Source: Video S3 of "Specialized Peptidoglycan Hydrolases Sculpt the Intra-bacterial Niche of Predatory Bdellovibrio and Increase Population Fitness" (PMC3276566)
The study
Bdellovibrio bacteriovorus HD100 is a small bacterium that preys on other Gram-negative bacteria and can grow inside them. The authors delete two of its dacB-like genes, bd0816 and bd3459, which encode relatives of PBP4 peptidoglycan-cutting enzymes, and compare the encounters of mutant and wild-type predators with prey.

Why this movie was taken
It is an example of the double deletion mutant (Δbd0816 Δbd3459) with E. coli K-12 MG1655 prey; companion movies show wild type and another prey species. Predator and prey were mixed, left about 10 min at room temperature, then placed on a 1% agarose-Ca/HEPES pad. Single-panel phase contrast time-lapse, 100× objective, no fluorescent marker; cells look dark on a paler background. Bdellovibrio are the smaller cells, E. coli the larger. Methods give one frame per minute; the file has 28 frames, played at 7 per second. No clock is printed. Scale bar 2 µm.

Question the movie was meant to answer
What happens to the predator's position and to the prey cell's shape during the encounter, and when?

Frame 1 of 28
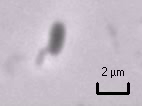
A Bdellovibrio cell has reached an E. coli cell and appears to be held by one end against its flank, close to a pole, while the prey still keeps its rod shape. The prey is about 2 µm long and 1 µm wide, straight-sided and evenly dense, with no sign of a predator inside. The slender predator, just over 1 µm long, lies wholly outside. One frame cannot prove firm attachment, but contact is plausible after roughly ten minutes of mixing. The fainter smudges nearby are probably other predators out of focus.

E. coli's shape is held by its peptidoglycan, a mesh of glycan strands cross-linked by peptides. From other work, wild-type Bdellovibrio attaches by its non-flagellated pole, opens a small pore through the outer membrane and wall, squeezes into the periplasm and reseals the hole. The prey meanwhile usually rounds into a bdelloplast, in which the predator digests the cytoplasm and grows. PBP4-type enzymes cut peptide cross-links, so Bd0816 and Bd3459 could loosen the prey wall for rounding, for entry, or for both. This mutant lacks both, so the film tests whether the predator can still get in, how long that takes, and whether the rod shape survives.

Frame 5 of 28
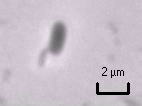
The Bdellovibrio is firmly attached and has not started to enter. Over about four minutes one of its poles stays on the same spot on the prey's flank, near the prey pole, while its free end swings only slightly, turning the cell closer to the prey's long axis. Its full length remains outside. Other small cells, probably swimming predators, appear nearby in one frame and are gone the next, so holding one site this long strengthens the earlier, tentative reading of attachment.

This is probably the stage when the predator commits to its prey and begins working on the outer membrane and wall beneath its attached pole, which phase contrast cannot resolve. The E. coli keeps its length, width and straight sides, so its peptidoglycan still bears the load and any cutting must be local or slight. That fits the loss of both enzymes, but this early, before any entry, it does not yet show that the mutant fails to round its prey.

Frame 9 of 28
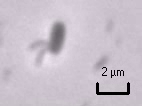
A second Bdellovibrio is now exploring the same E. coli while the first stays anchored and has still not begun to enter. The first predator keeps its pole on the original site, with about 1 µm of its body still outside. Another slender cell lay against the flank just beside it at frame 6, was not visible by frame 8, and at frame 9 a cell touches the flank next to the attachment site, pointing outward. With a minute between frames, this could be one predator returning or two different visitors. Frame 7 is out of focus, so it cannot settle this, and the new contact may be only transient collision or reversible attachment.

The prey remains a straight-sided rod, so its wall has not been broadly loosened. Its surface probably still offers a usable docking site. In wild-type predation one predator usually occupies each prey; whether losing the two enzymes makes double entry easier depends on whether this newcomer stays.

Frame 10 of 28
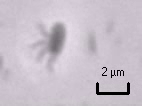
Several more Bdellovibrio have now converged on the same E. coli, and none has visibly entered. Within a minute the two slender cells at the prey become four, splayed along one flank and around the nearby pole. The anchored predator keeps its site, and a second cell again lies beside it, but with one-minute gaps it need not be the cell seen a minute ago, so it cannot yet be called attached. The two newcomers, one farther up the flank and one at the pole, could likewise be reversible contacts. Another predator lies free nearby.

The crowding probably reflects many swimming predators meeting a rare prey cell whose surface still accepts attachment; nothing here shows that losing the two enzymes promotes it. The prey remains a rod, so its wall has not given way. Its far end looks slightly paler, but with the focus softer here, that is not evidence of leakage or entry.

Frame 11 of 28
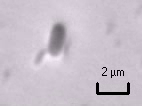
Most of the crowding was reversible: within a minute the other predators have left that side of the E. coli, the one beside the attachment site included, while the original Bdellovibrio still holds its place on the flank near the pole. One slender, faint cell now lies along the opposite flank; it could be the free-swimming neighbour, which is no longer where it was, or one of the departed visitors, and it may only be touching.

In other work, Bdellovibrio first attaches reversibly for a short recognition period and only then, on a suitable prey, irreversibly (PMC4237445). The anchored cell has probably made that transition, perhaps held by pole-associated adhesins or pili that this film cannot show. Fully 1 µm of it remains outside, so entry is not evident after ten minutes of filming. The prey is still a straight-sided rod, and its paler end has switched, which supports a focus effect rather than leakage.

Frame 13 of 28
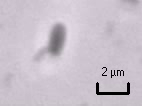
The anchored Bdellovibrio now has the E. coli to itself and is still at the attachment stage, twelve minutes into filming. The faint cell along the opposite flank is gone within a minute, so its contact was reversible too. The remaining predator keeps its pole on the same site. By frame 12 its curved body meets the prey surface more squarely, and its free end then swings slightly outward. This probably reflects pivoting about a fixed pole rather than entry, because a little over 1 µm of the cell is still outside.

The prey keeps its straight sides and width, so its peptidoglycan still carries the load. Its paler end has switched again as the focus shifted, so that shading says nothing about its contents. The predator may be opening a pore beneath its pole, but this would be hidden here. The wait alone does not show slow entry: attachment began before filming, and in the wild-type companion film the predator also stays outside through some 17 successive images. The contrast lies in the prey, because the wild-type's prey was already shortening and widening during that wait and this one is not.

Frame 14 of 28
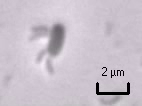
A second wave of Bdellovibrio has reached the E. coli within a minute, while the anchored predator still holds its site and has not visibly entered. One newcomer touches or nearly touches the prey pole beside it. Another one or two lie end-on to the same flank near the far pole; their forked outline could be two cells or one that moved during the exposure. This resembles the crowding at frame 10, which cleared within a minute, so these are best read as reversible contacts for now. The occupied prey evidently still draws encounters, probably because its outer surface is largely intact and predators are plentiful.

The anchored cell has swung back toward the prey's long axis. About 1 µm remains outside, and its slightly shorter look is within what tilt and focus could produce. The E. coli is still a rod of unchanged width, so thirteen minutes of filmed attachment have not rounded it.

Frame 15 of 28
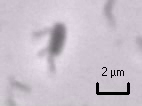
The anchored Bdellovibrio may now be starting to enter: it still meets the same site, but only about 0.75 µm of it shows outside, against about 1.1 µm a minute ago. It has also pivoted outward again and looks faint in this softer focus. Similar softness a few minutes earlier still left nearly 1 µm visible, so focus alone is a poor explanation. Tilt out of the plane remains possible, and continued shortening would be needed to tell them apart. No predator outline is visible inside the prey.

The second wave has not cleared as fast as the first, and three Bdellovibrio touch the E. coli. The forked outline near the far pole has become one slender cell meeting the flank end-on, so either its partner left or the fork was one moving cell. The visitor at the near pole remains, its inner end now against the prey beside the original site. One-minute gaps cannot prove these are the same individuals, and two frames of contact do not show that any has committed.

The prey remains a rod of unchanged width, so its peptidoglycan still holds its shape while the predator's outside part shortens.

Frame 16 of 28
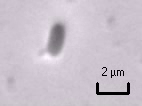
The second wave of Bdellovibrio has let go, leaving only the original predator at its site on the E. coli flank, and its outside part is still short. Within a minute, both the cell end-on near the far pole and the one at the near pole have gone, so their contacts were probably reversible. Two waves of visitors have now left while this cell stayed, which makes its irreversible attachment more convincing.

Only about 0.75 µm of the anchored cell shows outside, no clear change from a minute ago, and it is thin and faint. The prey is in the same focus as at frames 8 and 11, when about 1.2 µm of this predator stood out clearly, so the shortening is not a focus effect. Early entry is now the likelier reading, although a tilted cell would also look short and faint. No predator outline is visible inside the prey.

The E. coli remains about 2 µm long and 1 µm wide with straight sides. If a pore is opening, the damage to its peptidoglycan is still local enough for the rest of the wall to hold the rod shape.

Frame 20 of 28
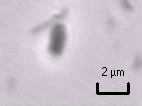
The anchored Bdellovibrio has most likely entered the E. coli, and the prey has stayed a rod. Its outside part shrank from about 0.75 µm to a barely visible trace at frame 17 and was gone by frame 18, always at the same site and with the prey in unchanged focus. Stepwise shortening favours entry, because sudden detachment would more likely remove a full-length cell. Counted from the first clear shortening, entry took three to four minutes after at least 13 minutes of filmed attachment; in the wild-type companion film the outside part is lost over about as many successive images. Detachment between frames remains possible, because no predator outline is resolved inside; the darker end nearest the entry site could be the predator or a focus change.

The prey keeps its roughly 2 by 1 µm shape, so its peptidoglycan was probably opened only locally. The wild-type's prey had already widened markedly before its predator began to shorten. Entry without rounding therefore suggests that Bd0816 and Bd3459 are needed more for reshaping prey than for getting in.

Other predators gather at the opposite pole, one at frame 18, about three at frame 19 and two now, so the prey surface still draws contacts.

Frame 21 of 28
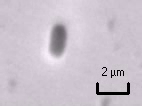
The E. coli is now free of visible outside predators and still a rod, about three minutes after the anchored Bdellovibrio disappeared from its surface. The two cells at the opposite pole have left within a minute, so this third cluster was also made of reversible contacts. Nothing has reappeared at the original site, which fits the first predator being inside, though it would also fit its having detached and swum off.

The darker end of the prey has switched to the pole away from the entry site. A predator could move within the periplasm, but the same switching occurred before entry, so focus or tilt is likelier and the dark end at frame 20 should not count as evidence of an internal predator.

The prey keeps its roughly 2 by 1 µm outline with no bulge, so its peptidoglycan still bears the load. If the predator is inside, the entry pore was probably small or has been resealed, since the prey shows no sign of collapse.

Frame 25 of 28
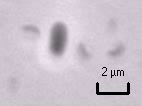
The E. coli has kept its rod shape for about seven minutes since the anchored Bdellovibrio disappeared, and no second predator has committed to it. The prey is still about 2 µm by 1 µm with no bulge, so if the first predator is inside, occupation alone has not rounded the cell. This extends the case that Bd0816 and Bd3459 are needed for reshaping the wall rather than for entry, probably because too few peptide cross-links are being cut to release the rod. Slower rounding, beyond this film, remains possible.

Nothing has re-emerged at the entry site, which fits internal residence but does not prove it. The density now leans toward the entry end, but it is diffuse and has shifted with focus before.

Free predators still pass close by. One met the mid-flank end-on at frame 24 and had left that spot a minute later, so this contact was also reversible, and the intact rod has not led to a second entry here.

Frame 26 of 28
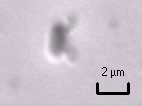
Two Bdellovibrio have newly met the E. coli within a minute, so its outer surface still draws predators about eight minutes after the first one disappeared. One touches the flank near the pole away from the entry end and points outward, while a fainter cell meets the same flank near the entry end. Three free predators were close by a minute ago and are no longer where they were, so they are the likely source. The cell near the entry end could in principle be the first predator re-emerging, but a free neighbour lay beside that stretch of flank, making a new arrival simpler.

Earlier clusters dispersed within minutes, so these contacts are probably reversible too, and one frame cannot show commitment. The prey remains a rod of about 2 by 1 µm, its peptidoglycan still bearing the load. Its density has shifted back toward the far end with softer focus, so the lean at frame 25 does not locate an internal predator.

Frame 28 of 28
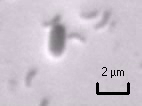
The film ends with the E. coli still a rod of about 2 by 1 µm, some ten minutes after the anchored Bdellovibrio disappeared from its flank. Both visitors from frame 26 had left a minute later, so those contacts were reversible. By the last frame new predators have arrived: a curved cell meets or nearly meets the mid-flank end-on, and one bent cell, or two crossing, touches the pole away from the entry end. Whether any commits lies beyond the film, and no second entry was seen.

The predator thus stayed attached at full length for at least 13 filmed minutes, shortened over three to four, and probably now lies in the periplasm, although none is resolved inside. Entry needs only a local pore, whereas rounding probably requires many peptide cross-links to be cut across the wall. The prey is at most some 0.05 µm shorter and wider than at the start, near the blur limit, whereas in the wild-type companion film the prey shortens by about a quarter, widens by nearly half and is an oval soon after entry. If the predator is inside, Bd0816 and Bd3459 are dispensable for entry, and their absence probably explains the lasting rod. Other work likewise reports rod-shaped invaded prey with this mutant (PMC10127604).

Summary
Bdellovibrio feeds by attaching to another bacterium, opening its envelope and, in other work, growing in the periplasm of a prey that rounds up. Here a predator lacking Bd0816 and Bd3459 was already held by one pole on an E. coli flank, near the prey pole, at the first frame, after about 10 min of mixing. It kept that site with about 1.1–1.2 µm outside for 13 min, its free end pivoting. Its outside part then shortened to about 0.75 µm (frames 15–16, 14–15 min), left a trace at frame 17 and was gone by frame 18 (17 min). It had most likely entered, although no predator is resolved inside.

Other predators met the prey in waves (frames 10, 14–15, 18–20, 26), each dispersing within minutes; new contacts were present at the end. The E. coli remained a rod of about 2 by 1 µm throughout, so its peptidoglycan still bore the load, and any pore was probably local.

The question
The predator stayed outside at one site through frame 14, was clearly shorter at frames 15–16 and was no longer visible by frame 18, about 17 min into filming. Focus does not explain this, because the prey looks the same at frames 8, 11 and 16–18. Shortening at a fixed site favours entry, but tilt followed by detachment between frames is not excluded. The prey-shape answer is clear for this one cell: it neither rounded nor bulged before, during or for about 10 min after the disappearance (compare frames 1, 15, 21 and 28), and any shortening or widening was no more than about 0.05 µm.

The wild-type companion film shows what is missing. Its E. coli, about 2.7 times as long as wide at first, was already down to about 1.9 when its predator began to shorten, and to about 1.4 soon after entry. If entry occurred here, the two enzymes are not essential for it and are needed for rounding, in line with other work that credits them with cutting prey cross-links (PMC4686830) and reports rod-shaped invaded prey with this mutant (PMC10127604). That work also says rounding speeds invasion, but these two clips do not show a delay: the wild-type predator also waited through some 17 successive images and lost its outside part over about as many images as here, and neither clip shows when attachment began.

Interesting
First, most contacts were reversible while one cell held on. In other work, a short reversible recognition step precedes irreversible attachment (PMC4237445). What makes one cell commit may be a rare surface site or the predator's own state. I am confident that visitors left, less so about the cause. Tracking dwell times at higher frame rates, with wild type and pilus mutants, would test it.

Second, no second predator visibly entered during the 10 min after the disappearance. Rounding by the two enzymes is thought to act as an occupancy signal that keeps later predators out (PMC4686830), so this unrounded prey should have stayed open. The likelier reason is that no other predator had committed: in a companion film of the same mutant, the second predator that entered an occupied E. coli had been attached from the start, and began to shorten several images after the first had vanished. Confidence is moderate. Counting double entries with differently labelled predators, mutant against wild type, would test it.

Third, the prey showed no lasting paling or collapse after the presumed entry, suggesting a small or resealed pore. Confidence is moderate about the lack of collapse and low about sealing, because focus changed the shading. A periplasmic fluorescent protein in the prey, plus a labelled predator, would test both leakage and internal residence.

